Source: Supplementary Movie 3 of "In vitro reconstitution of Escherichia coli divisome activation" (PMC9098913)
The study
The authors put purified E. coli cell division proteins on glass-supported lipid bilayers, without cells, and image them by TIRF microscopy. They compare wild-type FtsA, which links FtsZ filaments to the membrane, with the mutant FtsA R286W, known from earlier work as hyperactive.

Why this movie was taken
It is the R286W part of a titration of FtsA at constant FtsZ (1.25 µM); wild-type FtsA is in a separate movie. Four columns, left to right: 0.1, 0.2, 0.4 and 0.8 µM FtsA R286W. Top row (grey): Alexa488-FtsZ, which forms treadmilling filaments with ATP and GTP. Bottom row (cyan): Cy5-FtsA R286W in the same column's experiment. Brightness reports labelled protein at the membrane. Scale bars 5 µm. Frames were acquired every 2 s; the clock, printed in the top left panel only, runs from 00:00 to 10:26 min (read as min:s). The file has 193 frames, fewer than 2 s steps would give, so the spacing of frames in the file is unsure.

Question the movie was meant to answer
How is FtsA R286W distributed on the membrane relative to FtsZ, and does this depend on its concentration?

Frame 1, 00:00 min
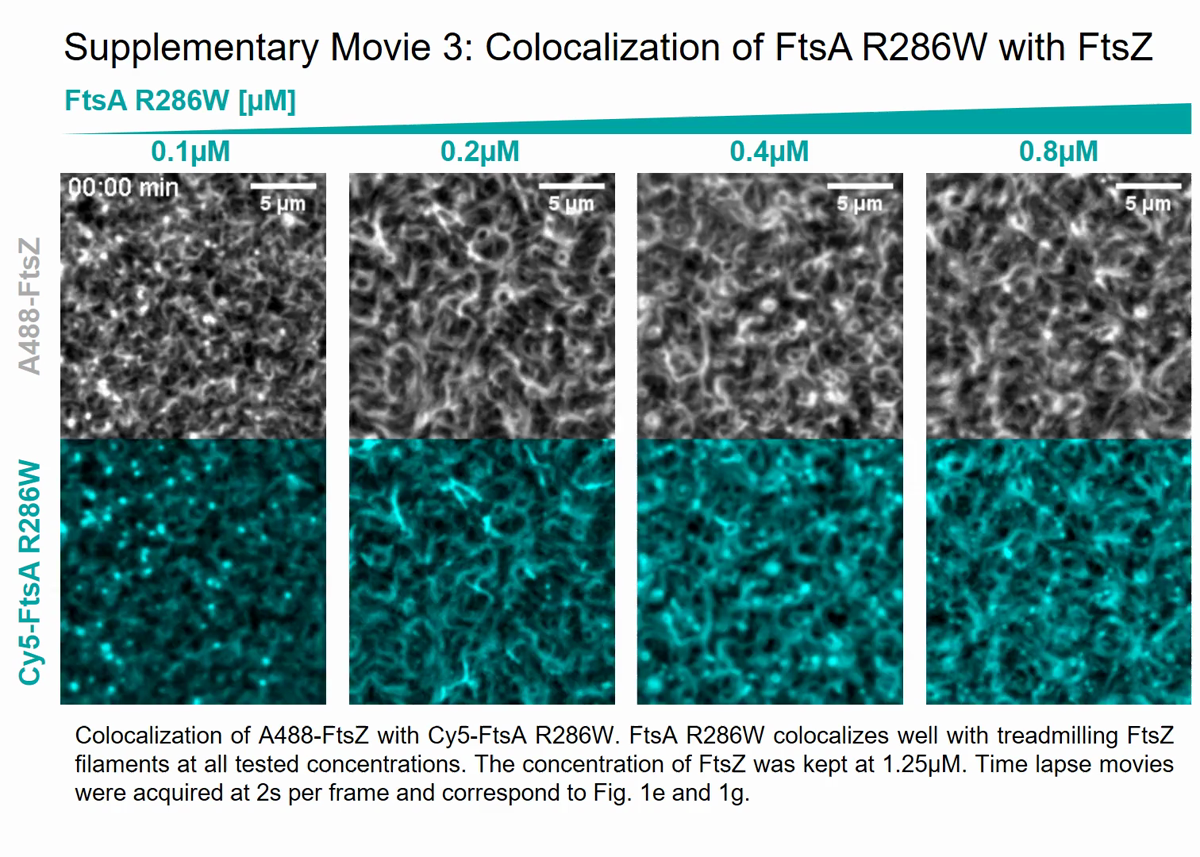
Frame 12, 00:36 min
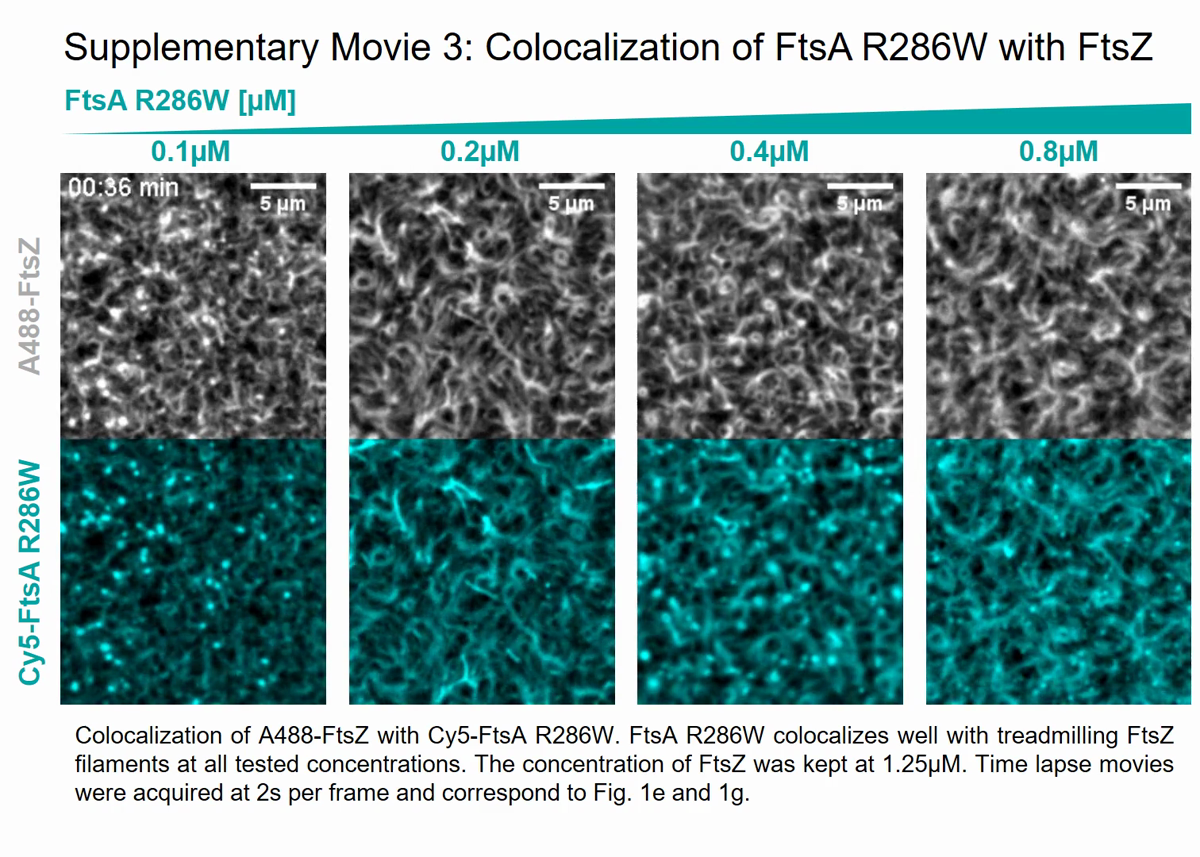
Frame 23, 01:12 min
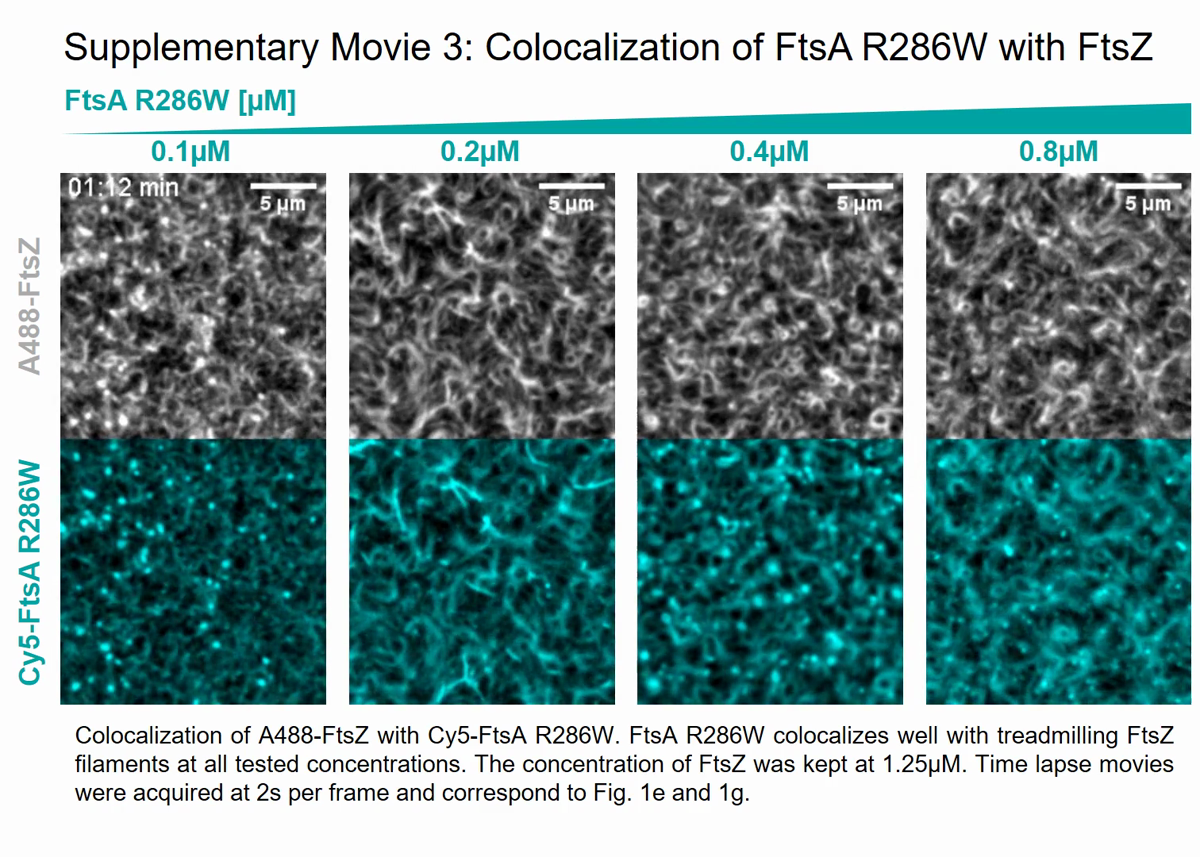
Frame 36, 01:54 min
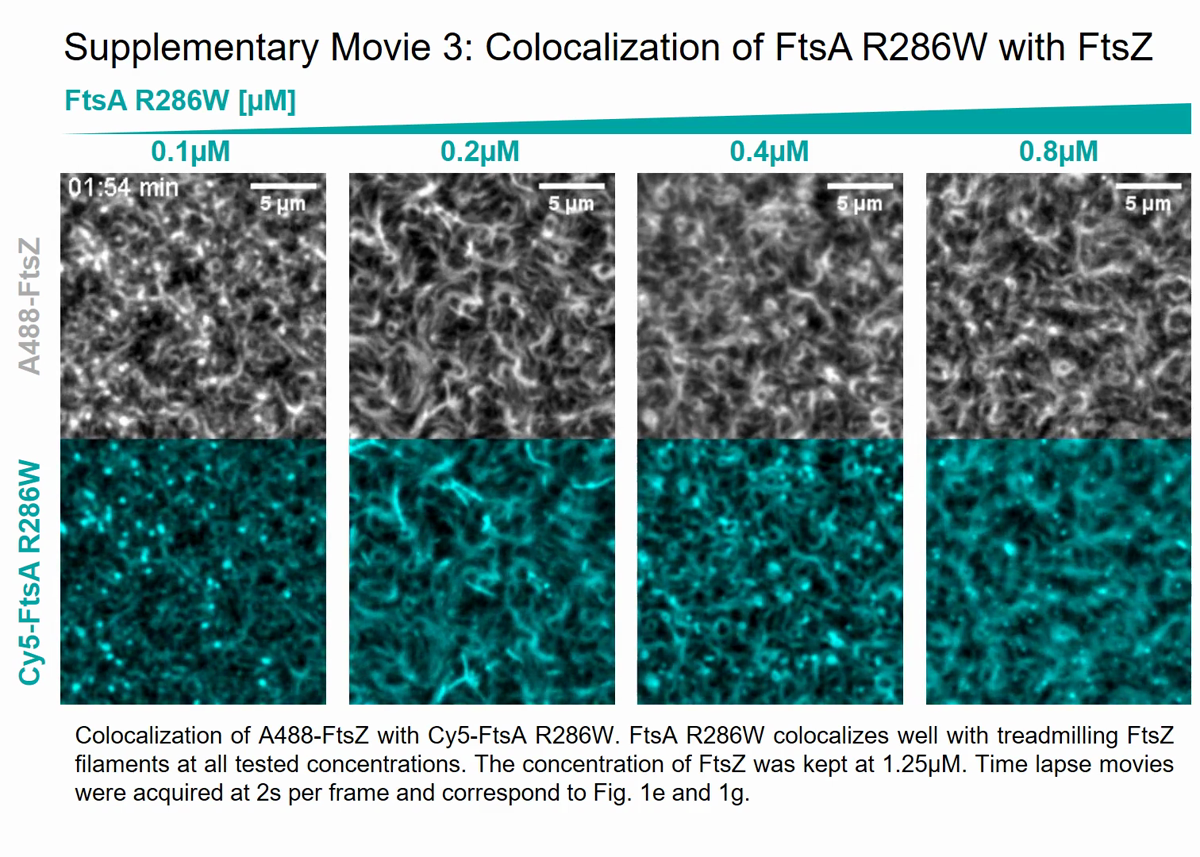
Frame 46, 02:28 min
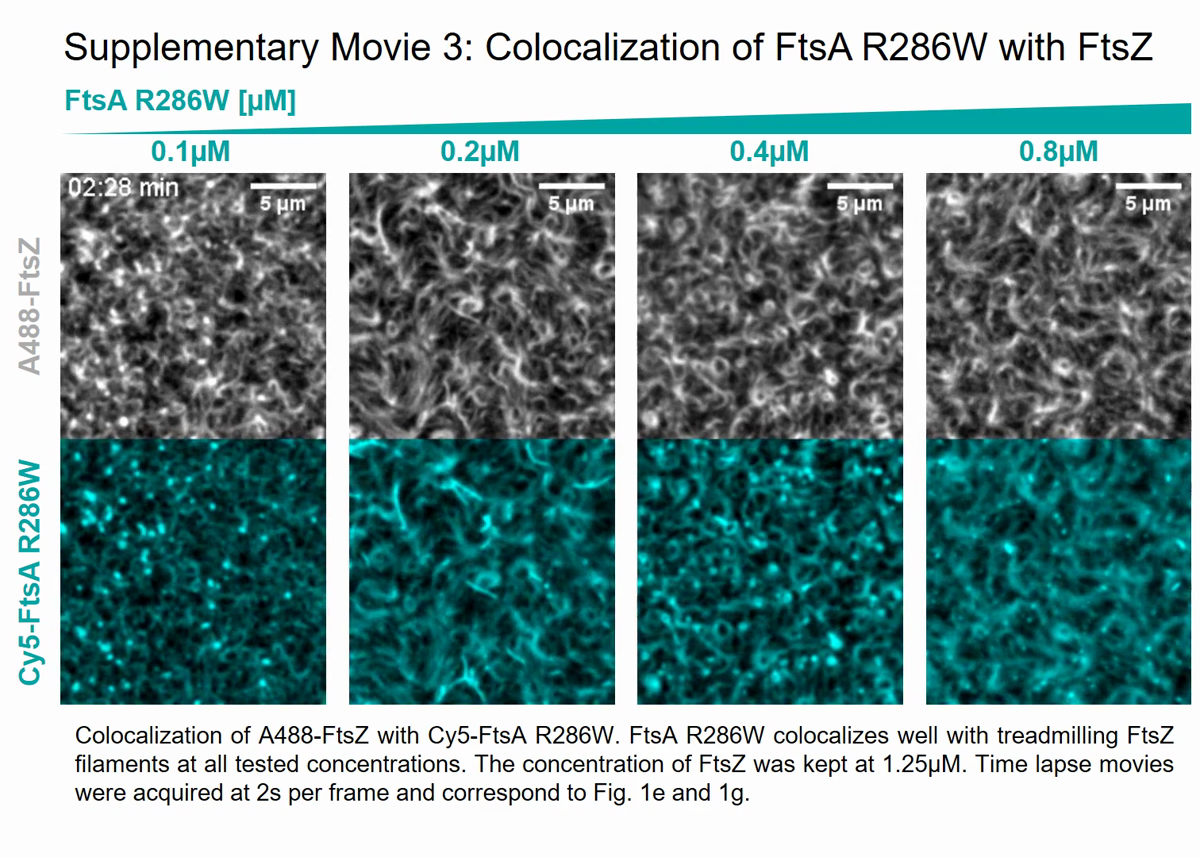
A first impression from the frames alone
A long-lived, FtsA-rich minority persists while filament-bound FtsA turns over, and FtsZ repeatedly gathers on it. Seen: bright puncta stay for minutes while the FtsZ mesh around them is redrawn. One spot lengthens into a rod in both proteins, and two submicrometre rings close beside the row at about 10:16. Early at 0.1 µM, FtsA is far more punctate than FtsZ, so the two are not in a fixed ratio everywhere. Inference: two kinetic pools of the mutant, one following filaments and one acting as lasting anchor or nucleation sites. The correlation averages over both pools and would not reveal this.

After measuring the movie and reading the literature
Lasting FtsA spots may be membrane flaws
Bright spots of the division protein FtsA stay put for ten minutes while filaments around them are rebuilt, but in another movie 47 of 62 such spots sit where a spot was already visible before filaments formed, and the one spot tested by bleaching swapped its FtsA quickly, so they may be fixed flaws of the artificial membrane and are not shown to be a long-lived FtsA pool.

What cannot be tested comes first: the movie has no lipid image and no frame before FtsZ, so the nature of its spots is inferred from other movies.

FtsA ties FtsZ filaments to the membrane, and the mutant R286W is thought to follow them because it exchanges fast. The first reader saw bright FtsA spots outlasting the filaments and proposed a second, lasting pool of FtsA that seeds filaments.

The spots are real. After registration and drift correction, 71% of 38 spots picked at the start of the 0.1 µM column were still bright at the end, against 6% of random positions; 55% of 20 at 0.2 µM, 86% of 21 at 0.4 µM, 22% of 18 at 0.8 µM. They hold more FtsA than their FtsZ predicts. FtsZ is raised there 65% of the time against 8%, although at 0.1 µM it does not come and go more often than elsewhere. One spot grows into a rod.

The two-pool reading is not supported. A lasting place is not a lasting molecule: the one spot I could test, at the edge of a bleached square in Movie 12, regained 64% of its lost excess when the mesh had regained 22%. That is a single, partly bleached spot. Nor must such spots wait for filaments: in Movie 8, 47 of 62 lasting spots stand where a spot was visible before the mesh formed, and 39 of 53 early spots are bright at the end. Fifteen lasting spots had no forerunner, and only 29 of 53 early spots were bright at all three checks. Movie 8 also contains FtsN. Spots are rarer in another 0.1 µM preparation and also occur with wild-type FtsA.

Seeding is mixed. At 0.1 µM new FtsZ signal is in excess only within about half a micrometre, much as around FtsZ-bright control sites; at 0.2 and 0.4 µM it exceeds controls, and rings lie somewhat nearer spots than chance. This speaks for some local effect on FtsZ, which a sticky flaw or an FtsA assembly could both give.

My reading, about 60% likely, is that many spots are fixed flaws or debris of the bilayer holding exchanging FtsA. Place-holding FtsA assemblies remain possible, since the donor signal suggests close packing.

The paper shows the spots in Fig. 1g without comment; Fig. 3 treats exchange as one population; a reviewer noted wild-type spots. The useful residue is a caution: fixed spots may contribute to slow FtsZ decorrelation in this movie. Whether they affect Fig. 1i is untested.

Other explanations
A. Two kinetic pools (lasting FtsA at anchors, exchanging FtsA on filaments), 10%. For: lasting FtsA excess. Against: 1 of 1 testable spot. In Movie 12 a 0.1 µM R286W spot at the edge of the bleach lost 50% of its excess, regaining 64% eight file frames later and 90% after 18; the mesh around it (bleached 77%) regained 22% and 47%. The spot later fell to 61% (frame 140), and one partly bleached, display-scaled spot with unequal bleach depth cannot exclude a slow fraction elsewhere. Dwell times on and off puncta were not measured.
B. R286W self-assemblies that keep their place while exchanging, 20%. For: Cy3 at that spot rises from 197 to 250 when Cy5 is bleached, so FtsA is close-packed; the rod grows; 15 of 62 spots lack a pre-mesh site. Against: the mesh also brightens in Cy3; abundance varies with preparation.
C. Nucleation sites for FtsZ, 10%. For: births near A-rich sites exceed FtsZ-bright controls at 0.2 and 0.4 µM, and rings are nearer sites than random. Against: no difference at 0.1 µM, the column named, beyond the spot's own width; none at 0.8 µM. Nearness could follow from more FtsA binding at a flaw.
D. Video artefact: rejected; sites appear in both channels and move with drift, frames not frozen.

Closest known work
Nearest: PMC9098913 (the source, opened): same spots visible, not analysed; fast R286W exchange measured as one population. PMC5979038 (opened at passages): FtsZ-YFP-mts rings grow from nucleation points on bilayers; same idea of local starts, but no FtsA, and the points are presumed small FtsZ filaments. PMC9262947 (opened at passages): FtsA-FtsZ on bilayers; passages found describe no lasting FtsA puncta. PMC5508204, PMC7613929 (abstracts only): FtsA minirings and double filaments by EM. Bilayer-defect search: general vesicle-fusion papers, none opened. Left as new: only the counts of lasting FtsA-rich sites and their pre-filament positions.

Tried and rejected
Movie 10 as a dwell-time test: panel crops did not match its layout and fixed background dominated, so a check is discarded. Movie 4: differencing removes static signal by design. Movie 12 at 0.2 µM: three spots away from the bleach or too unsteady to use; 0.4 and 0.8 µM: none found. Ring and birth tests in a check are partly circular (FtsA and FtsZ correlate about 0.87 at 0.1 µM), hence a check.

